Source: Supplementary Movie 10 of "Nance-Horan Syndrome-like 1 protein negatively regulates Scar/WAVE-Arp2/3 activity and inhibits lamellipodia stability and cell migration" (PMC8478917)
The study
The authors work mainly with B16-F1 mouse melanoma cells, which form large lamellipodia on flat substrates. They remove or overexpress NHSL1 (Nance-Horan Syndrome-like 1) and test what it does in lamellipodia and cell migration.

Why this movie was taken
It is part of the analysis of cell-edge movement. Left column: control cell; right column: cell overexpressing Myc-tagged NHSL1. Cells are on laminin and express LifeAct-EGFP, which labels F-actin (grey, bottom row). Top row: the computed outline of the same cell, blue where the edge protrudes and red where it retracts. The red arrows in the bottom row appear to be the protrusion vectors calculated along the segmented edge; the meaning of the thin dark line along part of the edge is not stated. One frame every 5 s; the printed clock (min:s) runs from 00:00 to 09:35. Scale bar 20 µm, according to the matching figure.

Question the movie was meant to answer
Does extra NHSL1 change how the cell edge protrudes and retracts over time, and if so, how?

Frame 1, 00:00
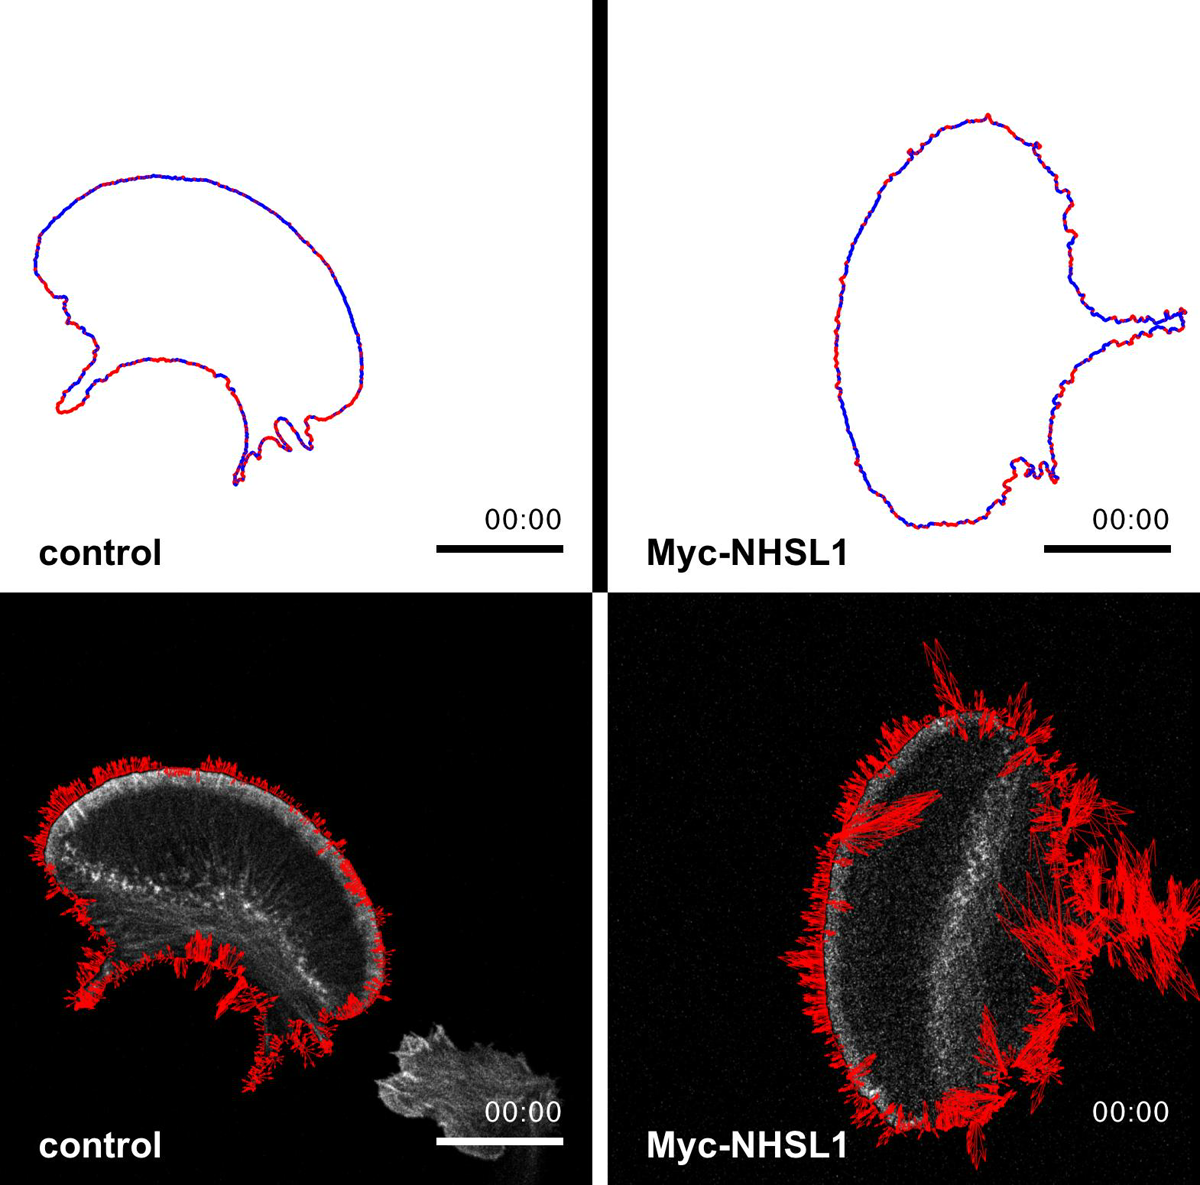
Both melanoma cells are polarised for crawling, each with a broad, convex lamellipodium at the front and a narrower, tethered rear. In such sheets, Rac typically activates the WAVE complex, which switches on Arp2/3 to nucleate branched actin. Filaments growing against the membrane push it outward, while retrograde flow, adhesion to laminin and myosin contraction determine how much of that growth becomes advance. NHSL1 can occupy WAVE's place in an alternative form of that complex and is regarded as a counterweight to it (PMC10272187), so extra NHSL1 could plausibly alter how strongly or how steadily the edge is pushed.

The control cell is a crescent with a dense F-actin band along its leading edge, fine radial bundles behind it, actin-rich puncta ahead of the cell body, and retraction fibres trailing from its concave rear. Its front is scored mostly as protruding. The Myc-NHSL1 cell also builds a lamellipodial band, with an actin-rich zone deeper inside, a small pointed corner low on its rear edge and a long tail that reaches the border of the field. Its front is a patchier mix of protrusion and retraction. Its image is noisier and its band stands out less from the cell interior, which may reflect reporter expression rather than less F-actin and could make edge tracking jitter; the large inward vectors at the front match no visible indentation. One time point cannot yet show persistence.

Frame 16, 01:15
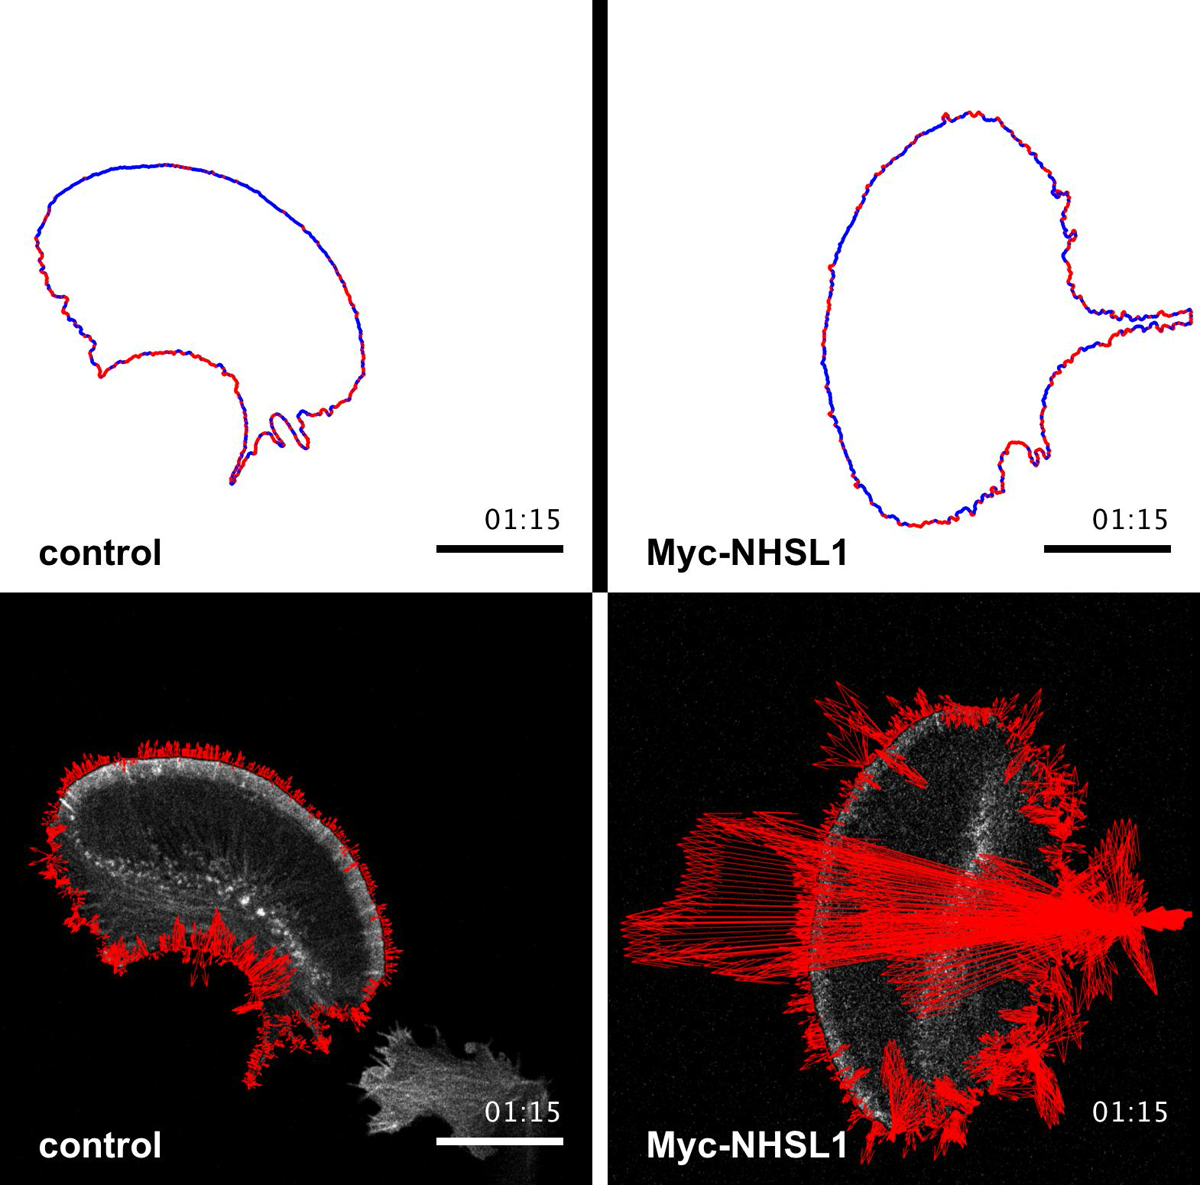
Both cells crawl forward, and the control cell also draws in part of its rear. The crest of the control front advances about 2 µm in 75 s and its forward flank about 1 µm, so actin growth outpaces retrograde flow along the whole front but most strongly in the direction of travel. At the rearmost end of its other shoulder the dense F-actin band is already fading, so the lamellipodium there is starting to shorten. The rear tether on that side creeps in by about 2.5 µm up to 00:25, then shortens another 4 µm by 00:40, at up to about 0.5 µm/s. That acceleration suggests its laminin adhesions first slipped and then gave way under tension, probably from myosin contraction and the pull of the advancing front, neither of which is labelled. The tether on the other side holds.

The Myc-NHSL1 cell's front also advances about 2 µm, keeping its F-actin band and long tail. Extra NHSL1 therefore does not stop protrusion here, and no clear speed difference has emerged. Protruding and retracting stretches still alternate along its front, but without visible indentations. The huge vectors spanning this cell are probably tail-outline mismatches, since no edge moved that far.

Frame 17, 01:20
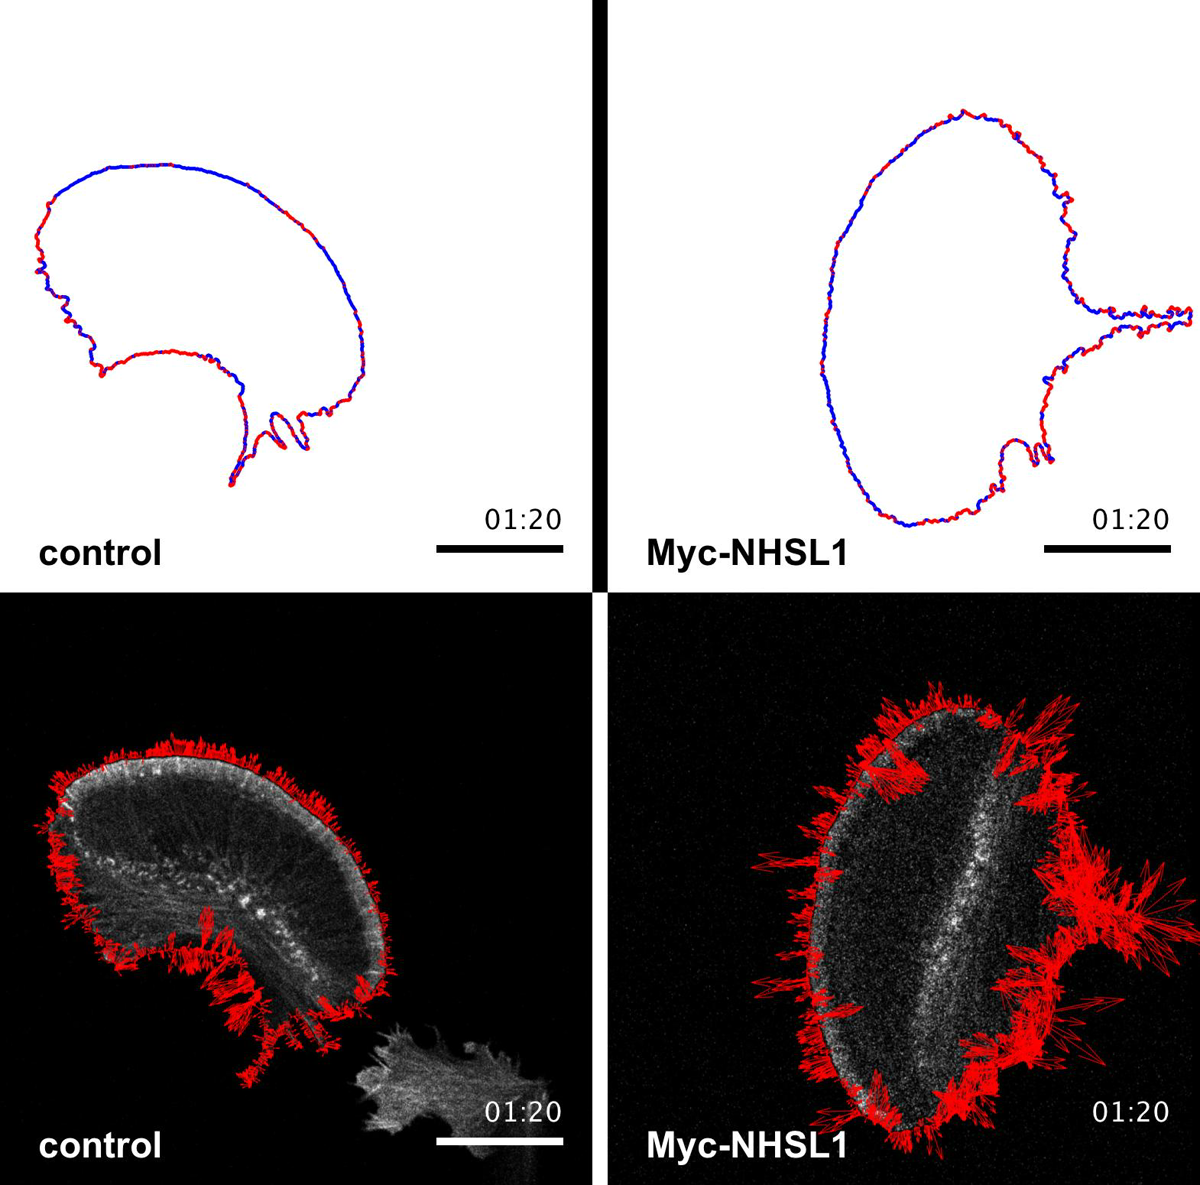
Neither cell changes its overall behaviour in these 5 s. At the pace so far, each front should gain only about 0.1 µm, too little to judge by eye. The Myc-NHSL1 cell keeps its shape and tail while the huge vectors across it vanish, supporting the view that they were outline mismatches and not a burst of movement.

More of this cell's front now scores as protruding, with fewer retracting stretches than at 01:15. Either its actin-driven push fluctuates within seconds or much of the earlier patchiness was tracking noise, so it is weak evidence for an NHSL1 effect.

With the vectors gone, the cell's deeper actin zone resolves into a row of puncta ahead of the cell body, as in the control. Both cells thus share the same basic layout, a lamellipodial band in front and puncta behind. What the puncta are, perhaps endocytic or adhesion-linked actin, LifeAct alone cannot tell.

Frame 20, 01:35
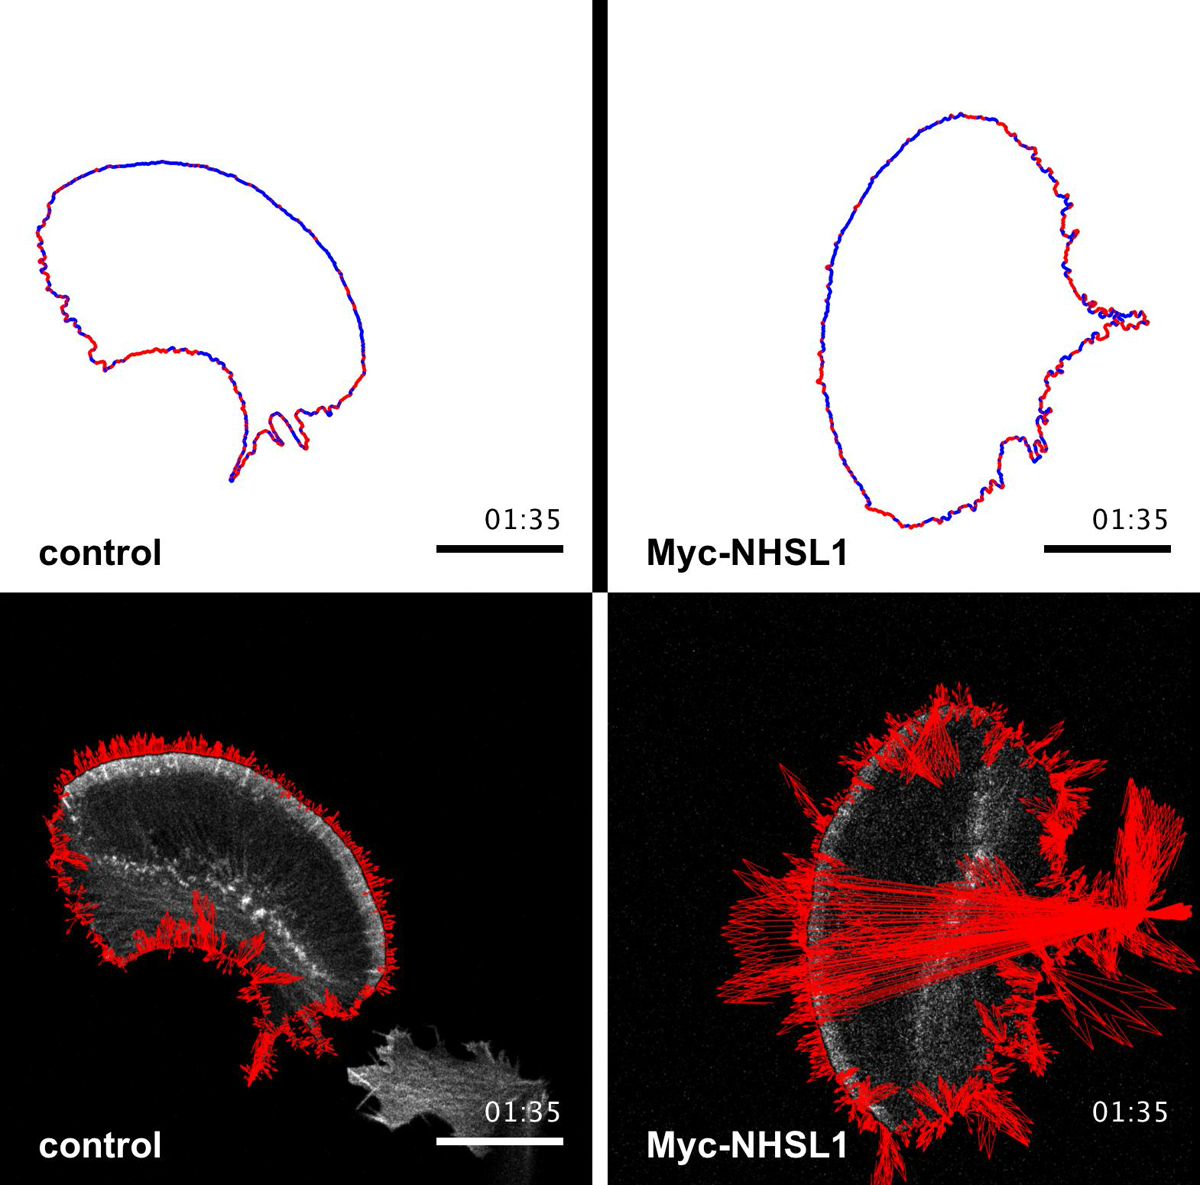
Both cells keep creeping forward in the same mode, each front gaining about 0.3–0.5 µm in these 15 s. Extra NHSL1 therefore still shows no effect on pace. The control front is scored as nearly unbroken protrusion, while its remaining rear tether holds.

The Myc-NHSL1 cell's traced tail keeps its length until 01:25, is roughly 8 µm shorter at 01:30, and remains short at 01:35. A loss of that size within 5 s could be an adhesion giving way with elastic recoil. But the tail is thin and dim, and at its full traced length it is cut off by the border of the field, so its true tip is out of sight and the tracing may simply have lost it. The cell-spanning vectors return at 01:35 although no edge moved that far, and the front does not surge, so release is unproven.

Retracting stretches come and go along the Myc-NHSL1 front without visible dents. Steadier pushing in the control is a hint, but this interval is too short to separate an NHSL1 effect from tracking noise.

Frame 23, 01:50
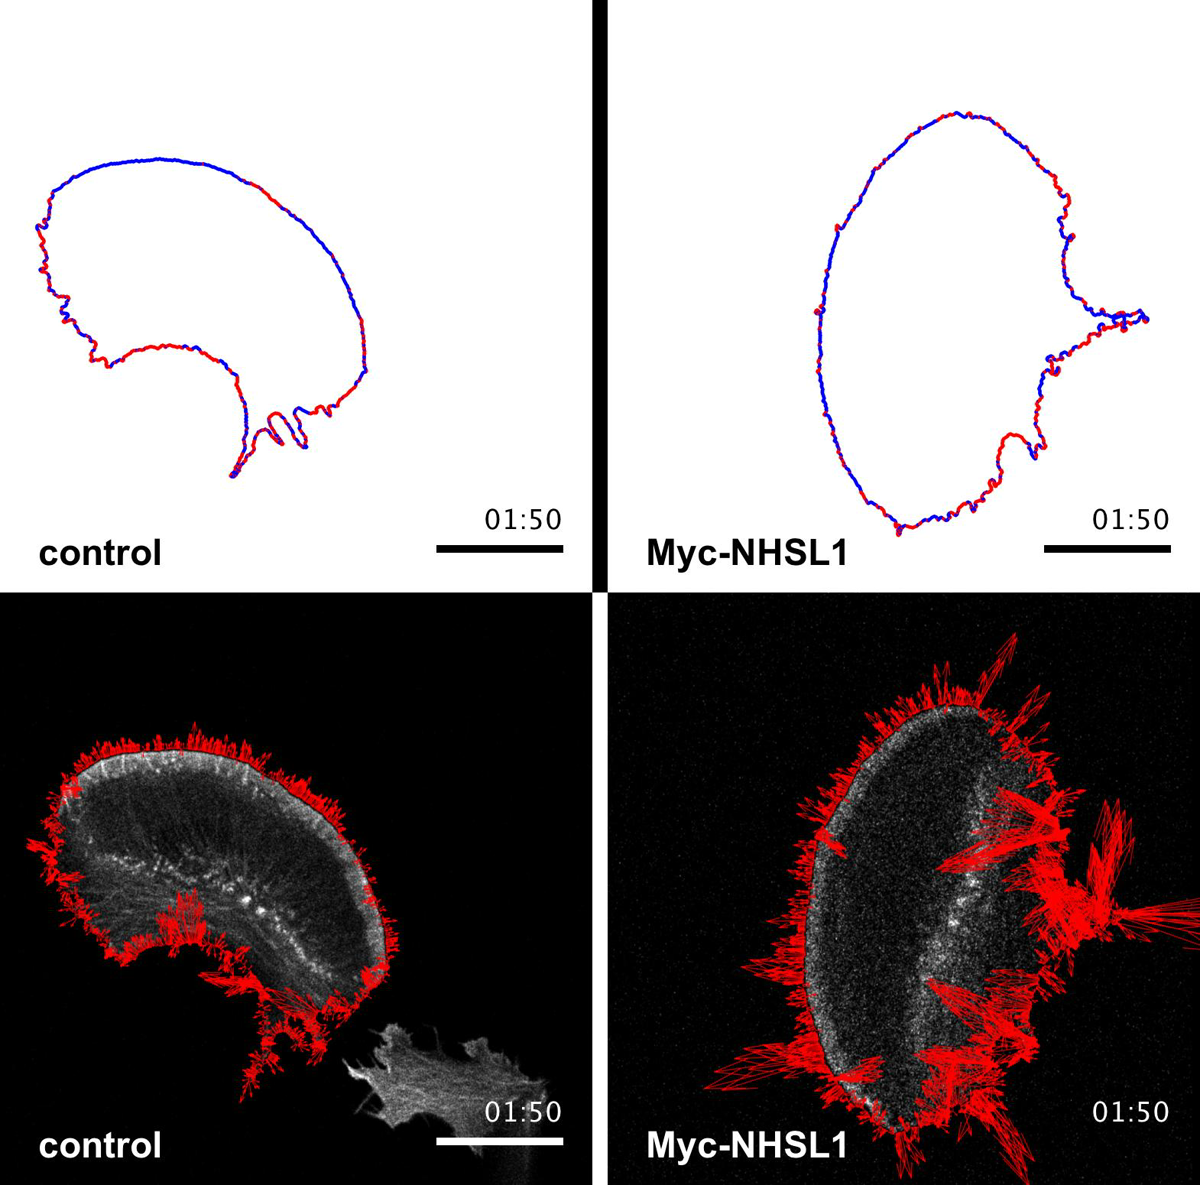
The Myc-NHSL1 cell has probably not released its tail. The traced tail is back at the border of the field at 01:45 and about 7 µm shorter again by 01:50. An anchored tail is unlikely to regrow and snap back within 10 s, so the outline is more likely finding and losing the same thin, dim process. Rear release there remains unproven.

Both cells keep creeping forward, each front gaining roughly 0.3–0.6 µm in 15 s, close to the measurement limit. The lamellipodial actin bands persist, so actin assembly still supports slow net advance in both. The control's rear tether also holds. By 01:50, the control front includes a retracting stretch on one flank, while the Myc-NHSL1 front scores mostly as protruding with short interruptions. That weakens the earlier hint of steadier pushing in the control, and an NHSL1 effect on persistence cannot yet be read from these brief fluctuations.

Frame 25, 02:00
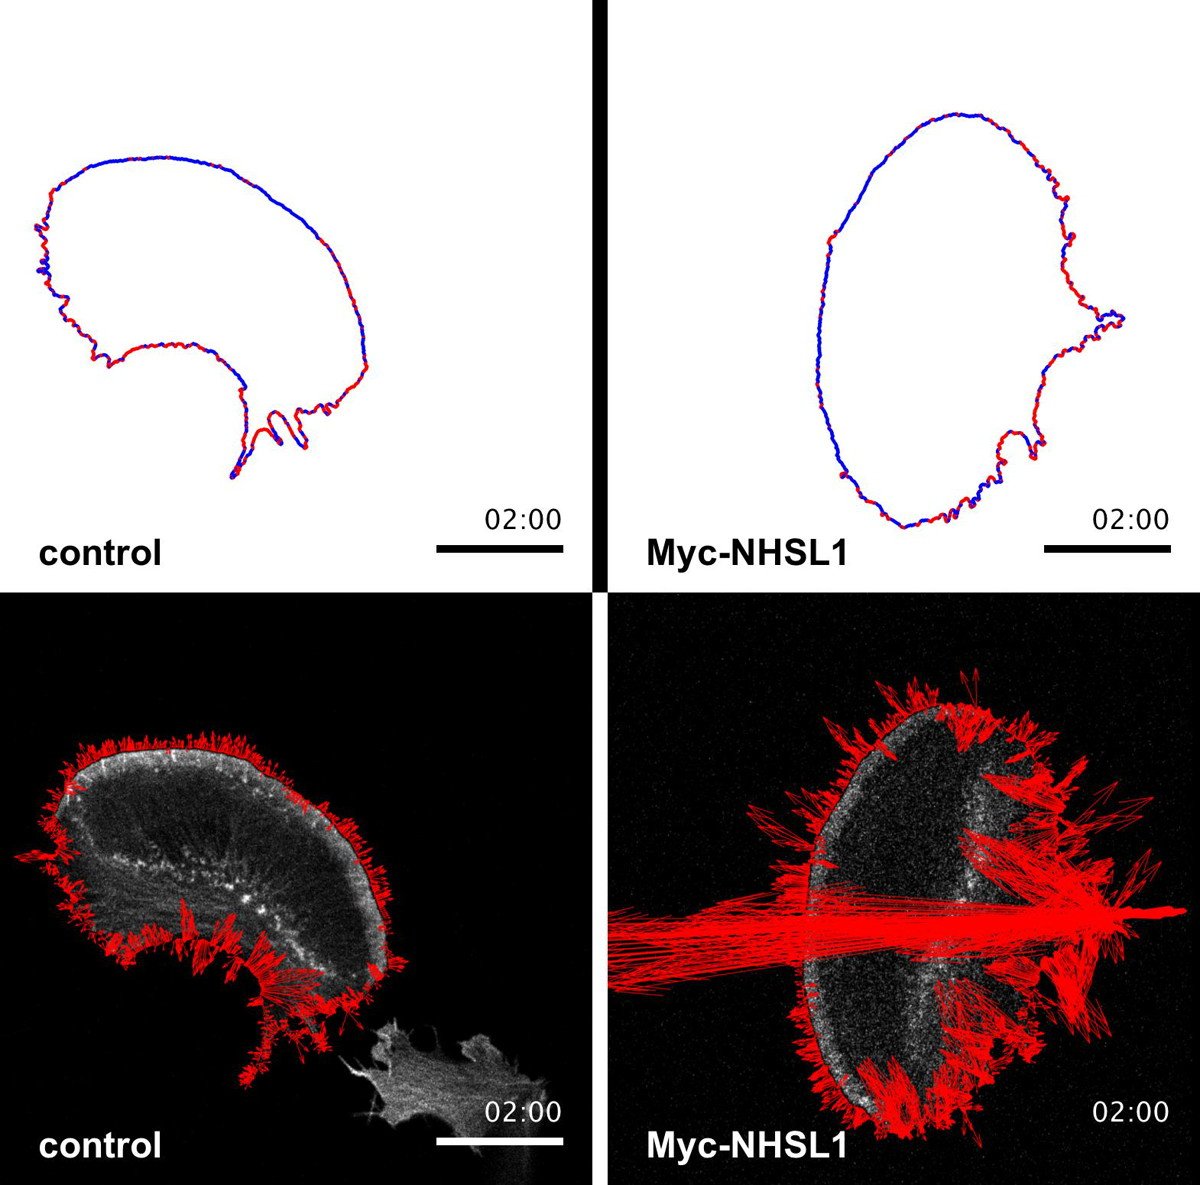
Both cells continue slow crawling, with no visible change of mode in these 10 s. Each front gains only about 0.2–0.4 µm, near the measurement limit, and keeps its F-actin band, so assembly at the membrane probably still slightly outpaces retrograde flow. The control's remaining rear tether stays at full length, so its adhesion is still holding.

The Myc-NHSL1 cell's middle front now scores as longer, nearly continuous protrusion, with short retracting stretches mostly near its ends. The control front protrudes mainly along its crest and alternates along one flank. Extra NHSL1 is thus compatible with locally coherent pushing over seconds, but this says nothing yet about persistence over minutes.

The Myc-NHSL1 tail's traced outline lengthens by about 4 µm at 01:55, then loses about 8 µm by 02:00. This repeat favours intermittent detection of a dim process over adhesion release. The cell-spanning vectors return with that loss, again fitting an outline mismatch.

